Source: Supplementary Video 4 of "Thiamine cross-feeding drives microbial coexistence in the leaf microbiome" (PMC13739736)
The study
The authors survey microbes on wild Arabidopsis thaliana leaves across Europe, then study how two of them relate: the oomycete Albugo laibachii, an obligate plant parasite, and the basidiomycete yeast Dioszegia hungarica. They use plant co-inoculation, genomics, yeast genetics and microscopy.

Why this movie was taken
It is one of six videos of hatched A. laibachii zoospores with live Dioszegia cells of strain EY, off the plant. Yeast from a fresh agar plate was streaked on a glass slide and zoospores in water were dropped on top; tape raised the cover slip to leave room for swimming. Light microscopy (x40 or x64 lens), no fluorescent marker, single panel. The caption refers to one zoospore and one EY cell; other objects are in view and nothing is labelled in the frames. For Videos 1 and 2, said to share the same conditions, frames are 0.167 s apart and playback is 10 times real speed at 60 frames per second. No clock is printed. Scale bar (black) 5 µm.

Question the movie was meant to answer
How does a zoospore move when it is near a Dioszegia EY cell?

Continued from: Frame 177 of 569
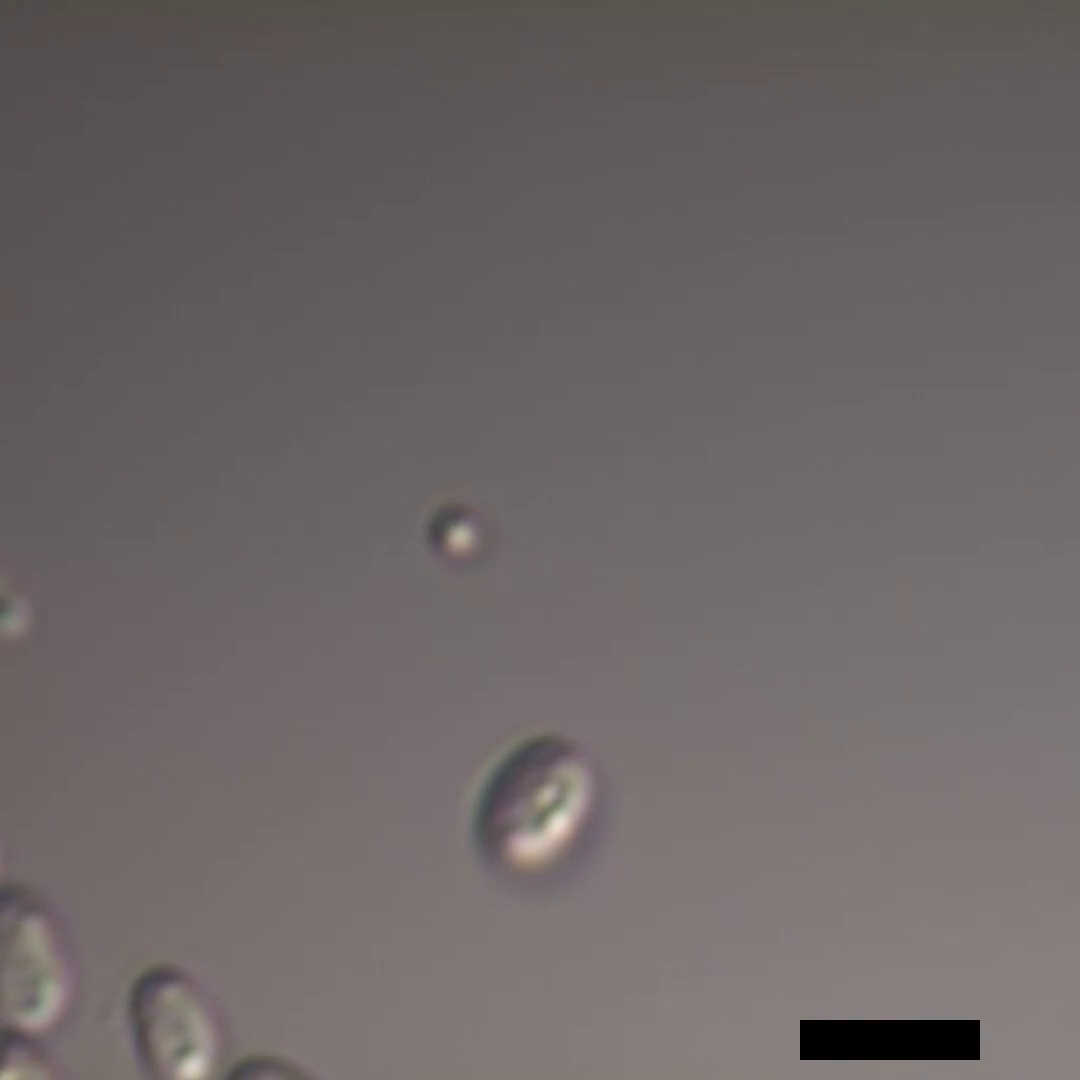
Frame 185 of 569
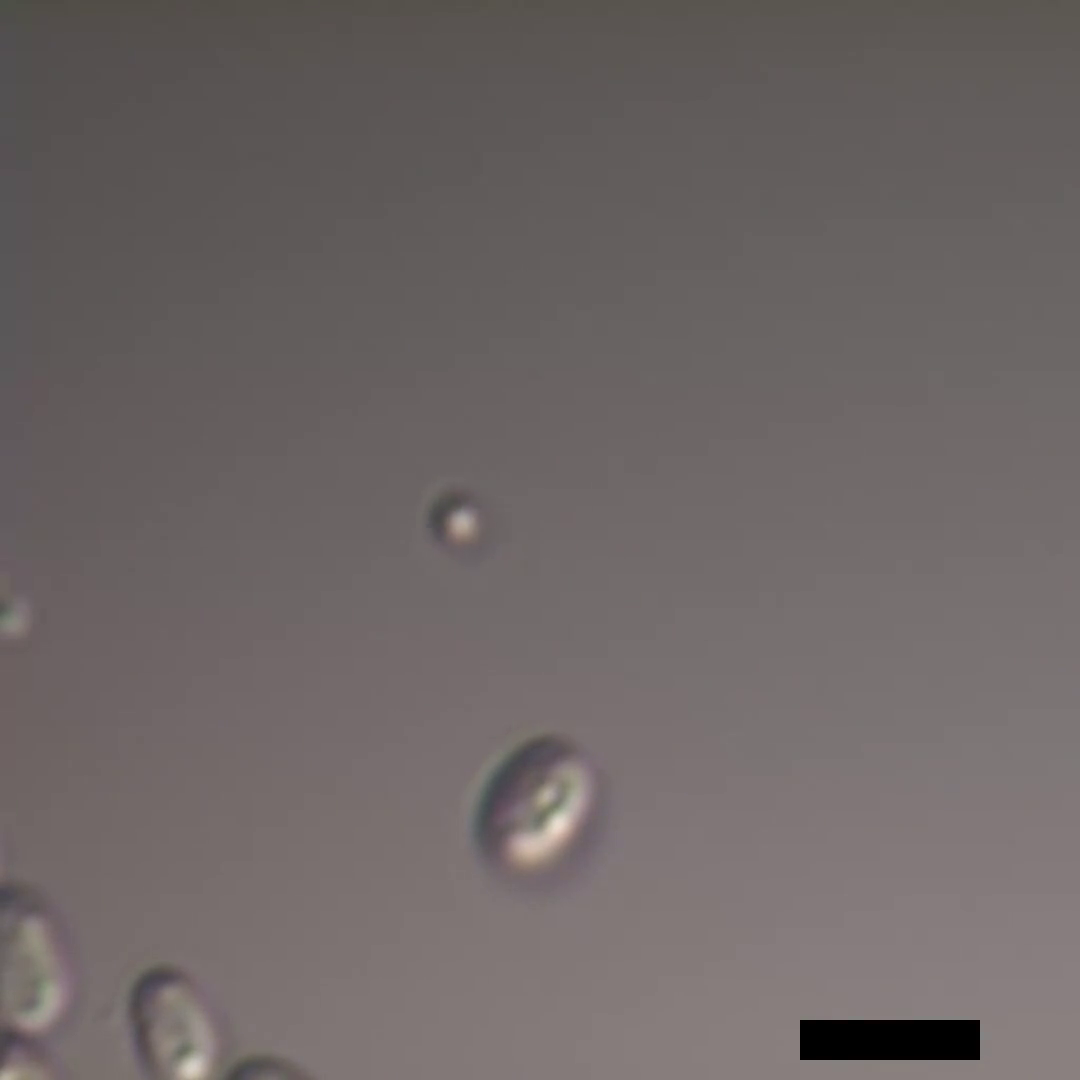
The presumed zoospore stays almost in place, jittering beside the yeast without going anywhere. It steps outward, shifts sideways while edging farther out, then comes back most of the way. It ends only about 0.3 to 0.4 µm from where it began, and its gap to the yeast widens slightly, from about 5.4 to 5.8 µm.

If timing matches Videos 1 and 2, these steps of about 0.15 to 0.45 µm are smaller than expected for a free 1.5 µm sphere, which thermal motion would typically carry about 1.2 µm in this 1.3 s. Chance could explain so short a lull. Drag near the glass is another possibility, but the body is not stuck, since it keeps shifting while the yeast stays fixed. The reversal gives no support to the slight current I considered for the last stretch.

Nothing here requires flagellar beating, and without a sustained heading or contact there is no sign of a response to the yeast.

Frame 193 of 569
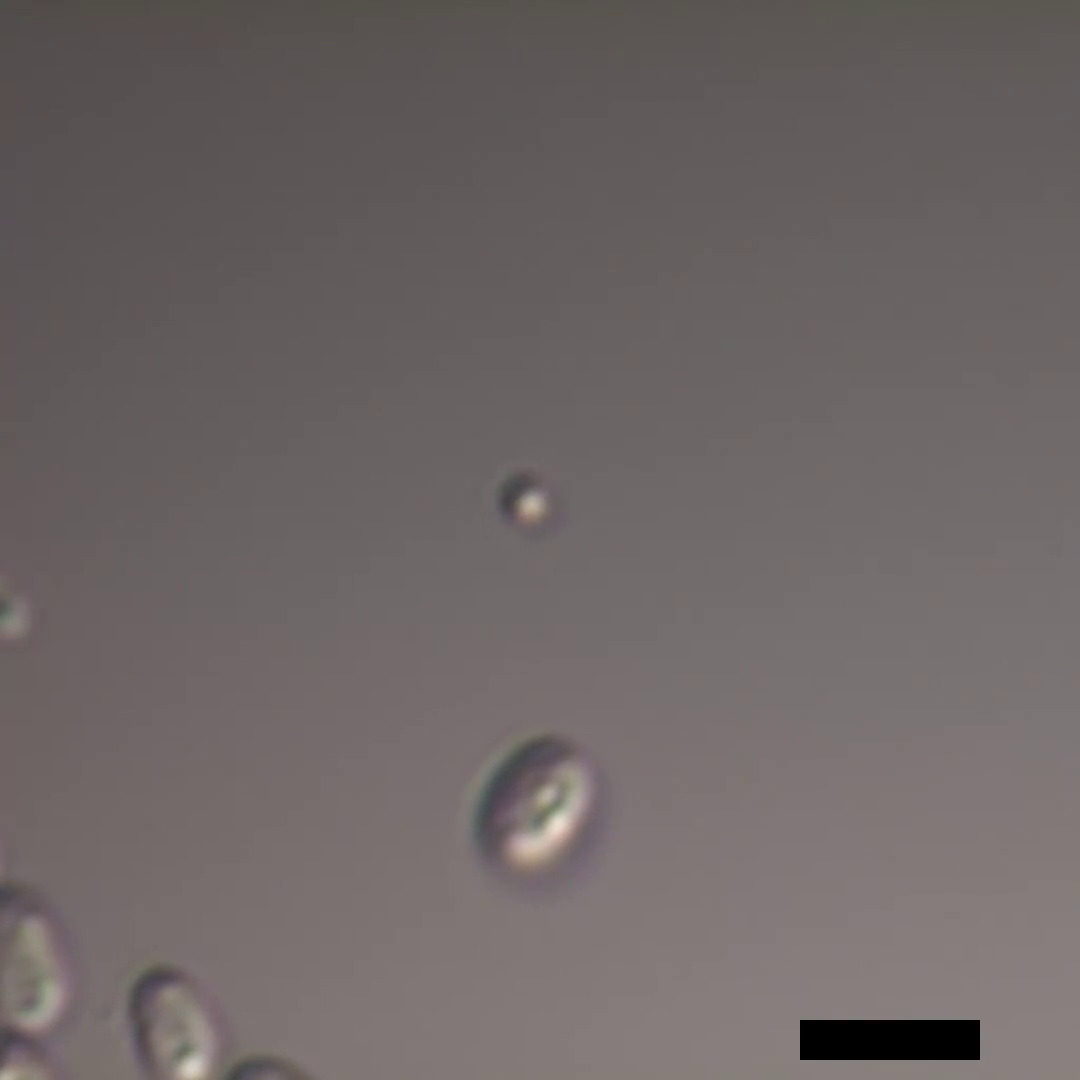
The presumed zoospore leaves its brief lull and slips sideways around the yeast, ending opposite its nearer pole with the gap almost unchanged at about 5.8 µm. It jumps nearly 0.9 µm outward and shifts sideways, then almost stalls. A diagonal step then takes it partly back toward the yeast, followed by another sideways one.

If timing matches Videos 1 and 2, the net shift of about 2 µm in 1.3 s exceeds the roughly 1.2 µm typical of thermal motion for a 1.5 µm sphere, but chance would produce this fairly often. A short flagellar push could also explain the larger steps, though the stall between them shows no sustained swimming. These brisk steps also make lasting drag from the glass a less likely cause of the preceding lull.

The outward jump and partial return leave the distance unchanged, so the motion shows neither attraction to nor repulsion by the yeast, which stays fixed and untouched.

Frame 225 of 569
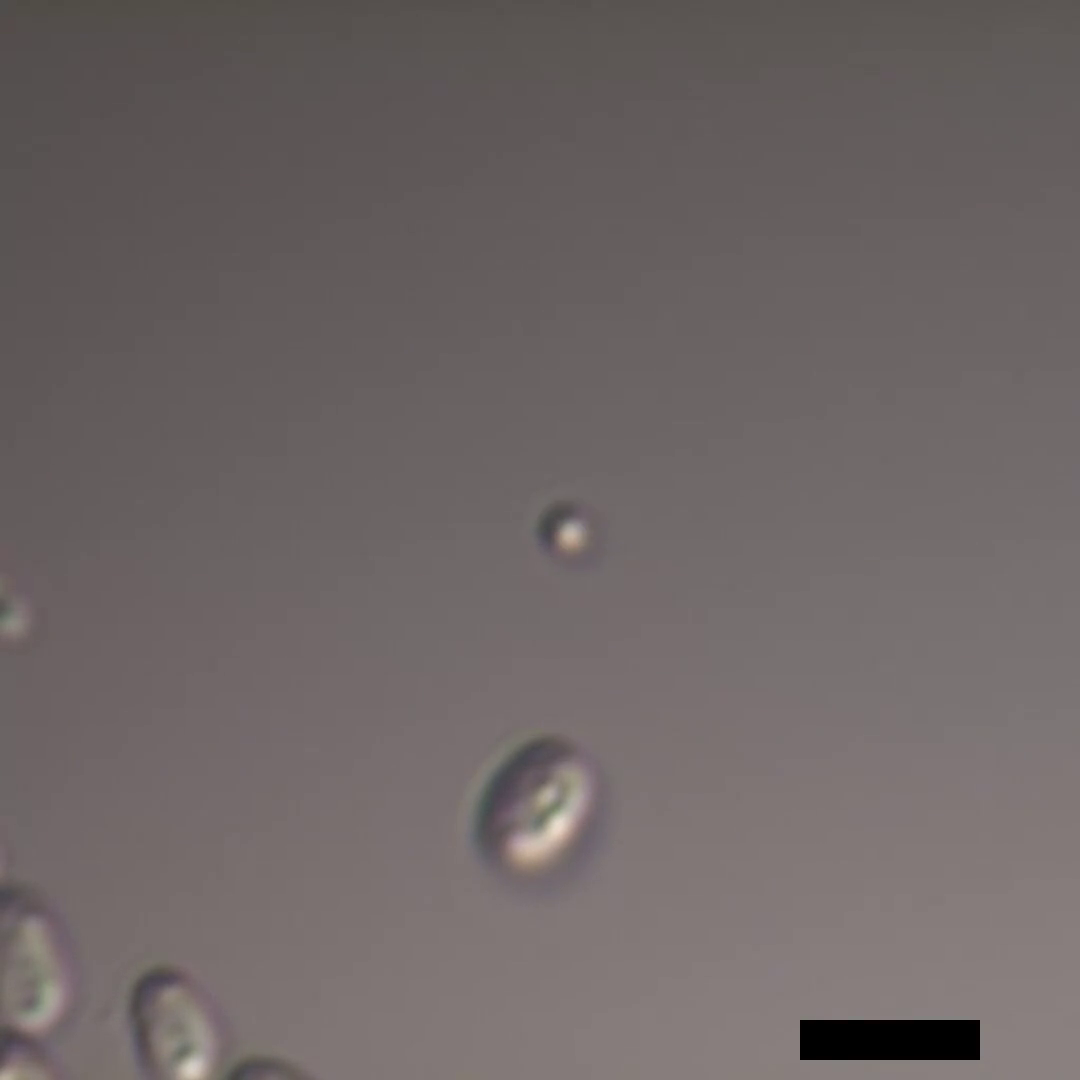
The presumed zoospore jitters in place, then makes an inward excursion that it partly reverses, so it still does not commit to the yeast. For roughly the first third of the interval it makes no net progress, but it does not stall: it swings up to about 0.7 µm from its start with steps as large as elsewhere. It then moves diagonally and more directly toward the yeast, narrowing the gap from about 5.8 to a little over 4 µm, backs off by about 1 µm and slips sideways, ending nearly 5 µm away.

If timing matches Videos 1 and 2, the net shift of about 1.4 µm in 5.3 s is below the roughly 2.5 µm typical of thermal motion for a 1.5 µm sphere. The steady jitter, without bursts separated by real pauses, gives no sign of intermittent flagellar beating. The inward move is therefore weak evidence for attraction and its reversal equally weak evidence for repulsion. The yeast stays fixed and untouched, and the body remains free.

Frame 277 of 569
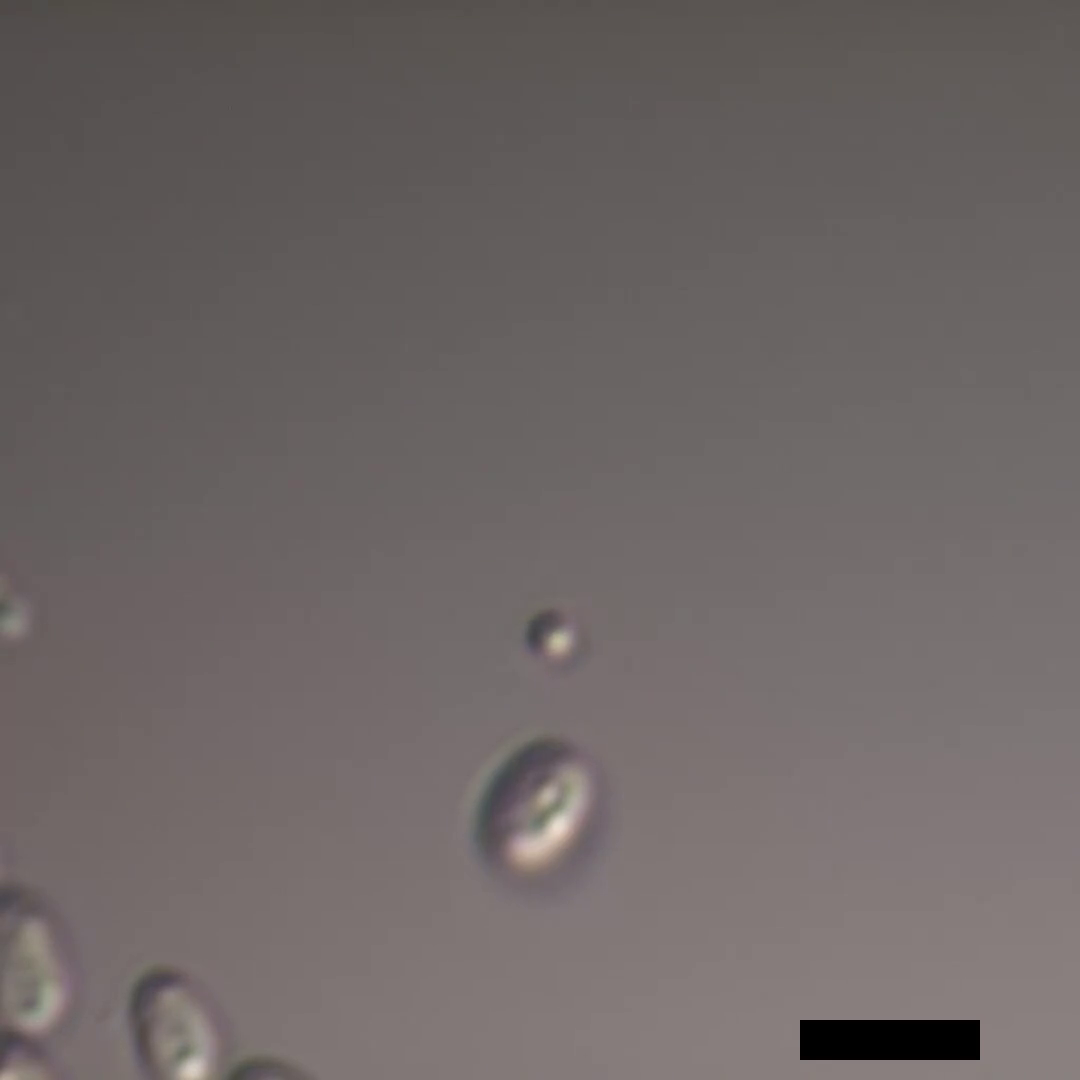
The presumed zoospore makes its closest approach so far, moving in over the yeast's nearer pole without touching it. It closes the gap from about 5 to about 1.5 µm in two inward runs separated by a slight retreat. It then stops advancing, slips back by about half a micrometre and moves about 1 µm sideways along the pole, ending near 2 µm away.

This is the most sustained inward drift since the first approach, so weak attraction or feeble swimming deserves consideration. However, if timing matches Videos 1 and 2, the net shift of 2.9 µm in 8.7 s is close to the roughly 3.2 µm typical of thermal motion for a 1.5 µm sphere, and the body does not speed up as it nears the yeast. The final sidestep could be a turn near the cell, but is small enough to be chance. The body looks slightly smaller and crisper, probably from drifting vertically through focus rather than from encysting. The yeast remains fixed and unchanged.

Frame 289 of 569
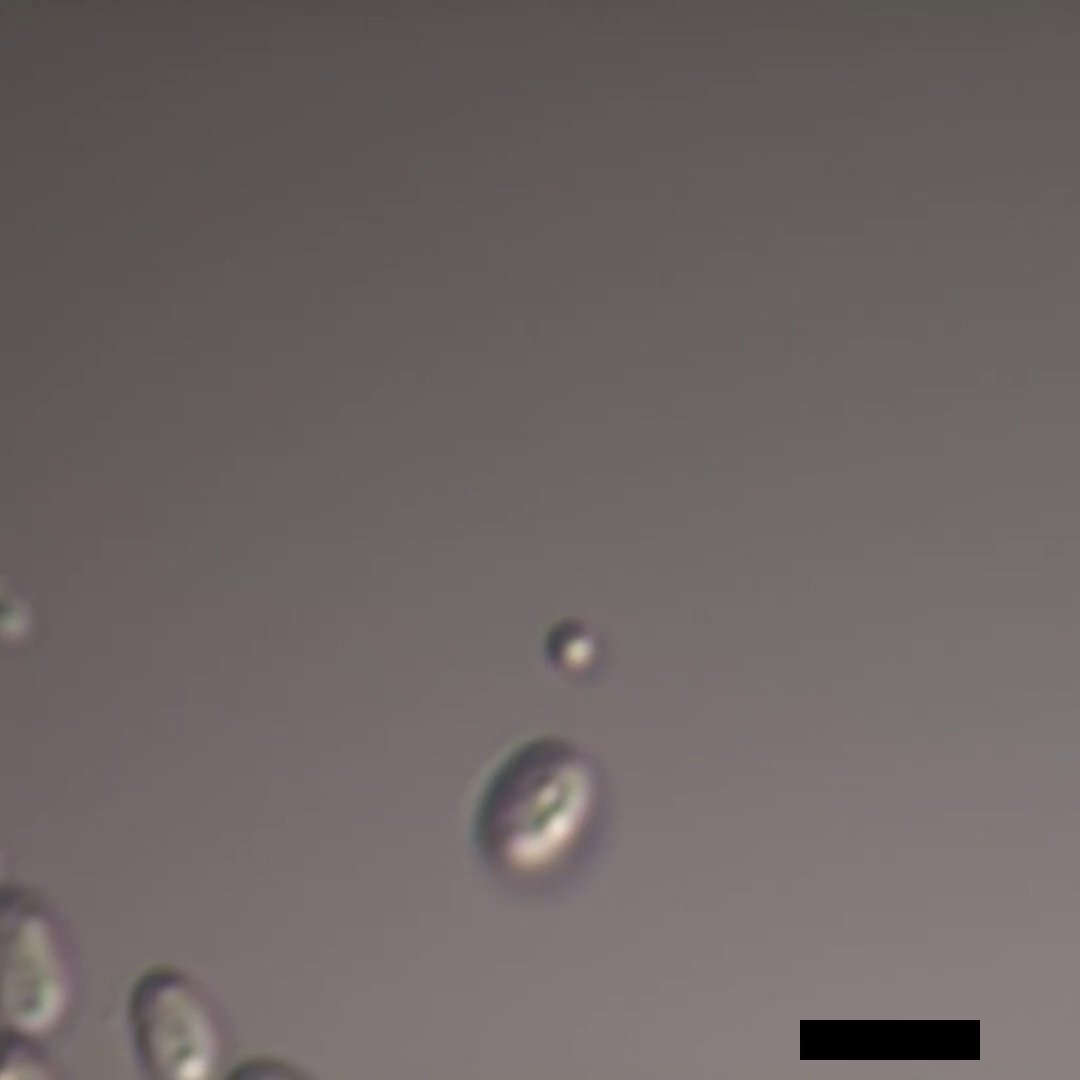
The presumed zoospore lingers over the yeast's nearer pole, neither closing in to make contact nor leaving. It first backs off about 0.5 µm, opening the gap to roughly 2.6 µm. After a pause it slips sideways and slightly inward by about 0.6 µm, almost stalls, then edges in again, ending about 0.6 µm from its start and near 2 µm from the yeast.

If timing matches Videos 1 and 2, this net shift is below the roughly 1.5 µm typical of thermal motion for a 1.5 µm sphere over 2 s, so no flagellar push is needed. The previous inward drift did not continue as a run, which weakens the case for attraction, and the small retreat was reversed, so proximity triggers no clear avoidance either. Staying this close could reflect weak retention or drag near the glass, but so short a lull may be chance. The body remains round and mobile; the yeast is unchanged.

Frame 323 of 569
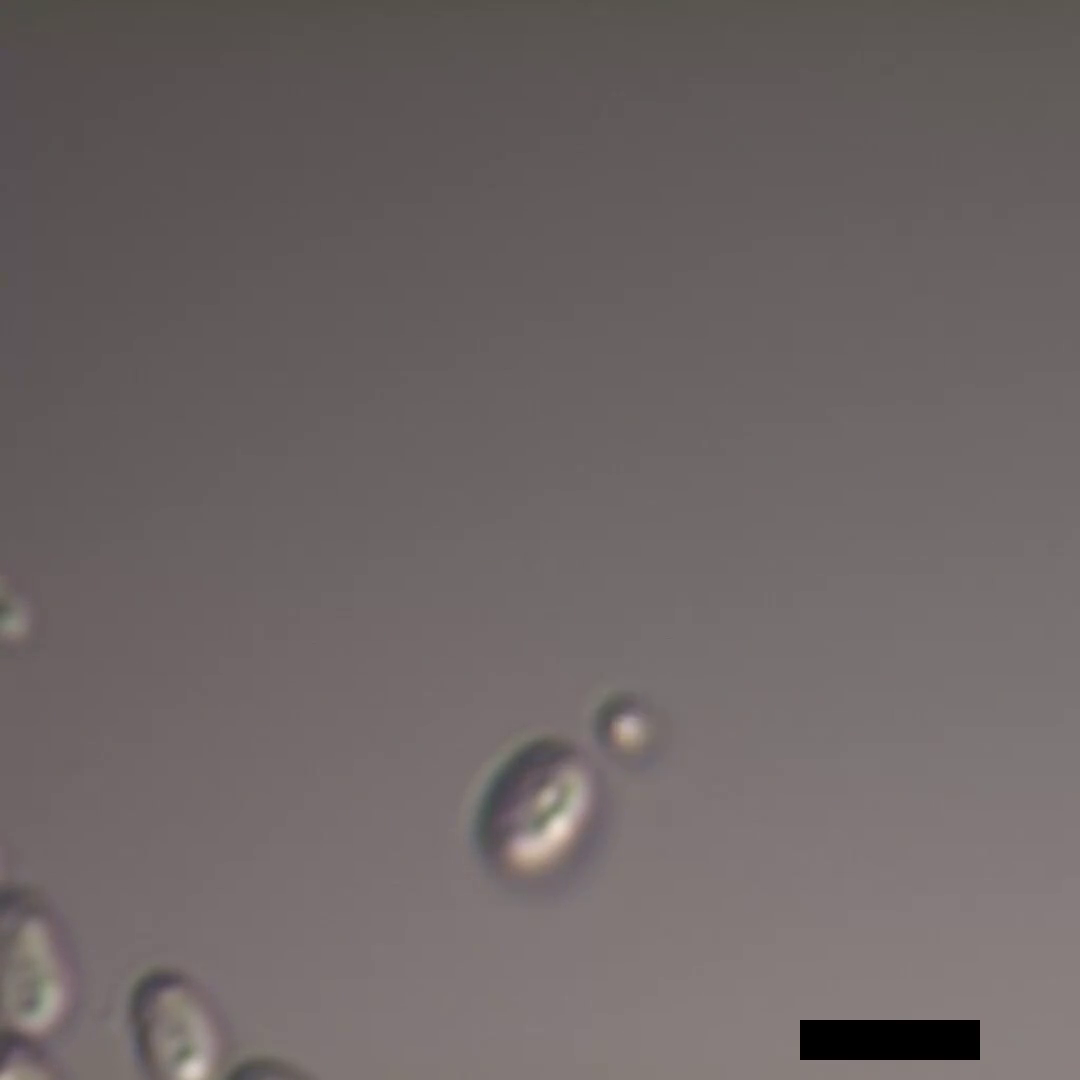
The presumed zoospore makes its first apparent contact with the yeast but does not stay attached. It slips about 0.8 µm sideways, then moves inward by roughly 0.9 µm twice until its outline meets the yeast's nearer pole. By the next view it has backed off about 0.75 µm. It then edges inward again and slides along the shoulder, ending only a few tenths of a micrometre from the wall.

The body looks softer at the moment of closest approach, so it may be passing at another height rather than touching. If it did touch, the quick separation argues against firm adhesion, and the later re-approach argues against lasting avoidance.

If timing matches Videos 1 and 2, the net 2.6 µm in 5.7 s is about what thermal motion gives a 1.5 µm sphere. Rebound from the yeast, weak retention nearby or feeble beating are possible, but none is required. The yeast is neither pushed nor visibly altered, and the body remains round and mobile.

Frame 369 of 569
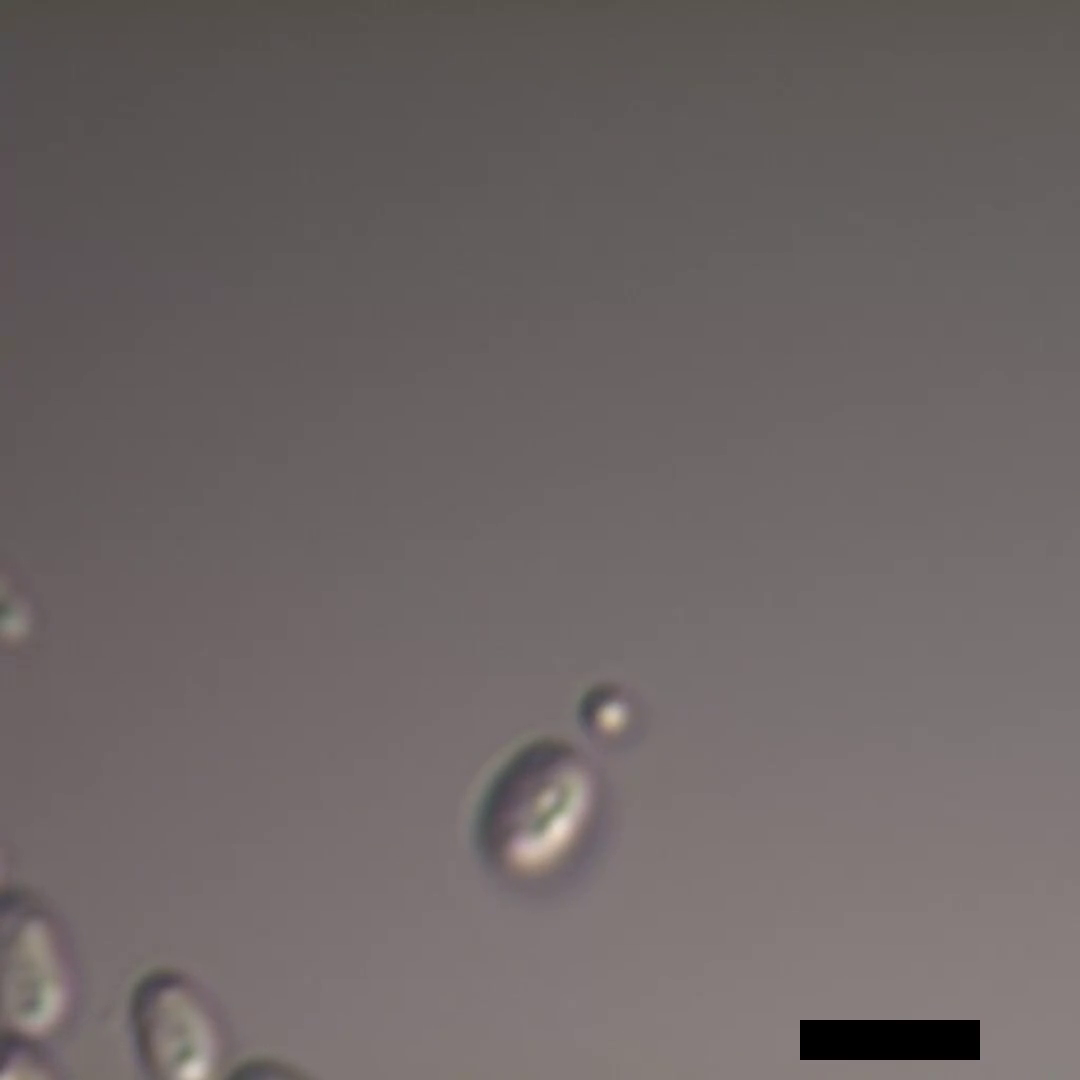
The presumed zoospore makes a second apparent contact with the yeast and lingers, sliding along the wall without becoming fixed. It first backs off about 0.8 µm, opening a gap of roughly 1 µm, then edges inward and sideways. A quicker step of about 1 µm brings its outline against the yeast's shoulder. For the rest of the interval it moves some 1.4 µm around the pole and partly back, touching or within about 0.3 µm of the wall.

The body is in sharper focus at this contact than at the first, making a real touch more likely. Its sliding argues against firm adhesion, but it does not clearly come away here.

If timing matches Videos 1 and 2, this stay lasts about 3 s. The net shift of about 0.6 µm in 7.7 s is well below the roughly 3 µm typical of a free 1.5 µm sphere, and its steps shorten while it is beside the wall. Drag near the wall or weak, reversible retention therefore gains some support, although chance could also explain the lingering. Nothing suggests avoidance or encystment, and the yeast stays unchanged.

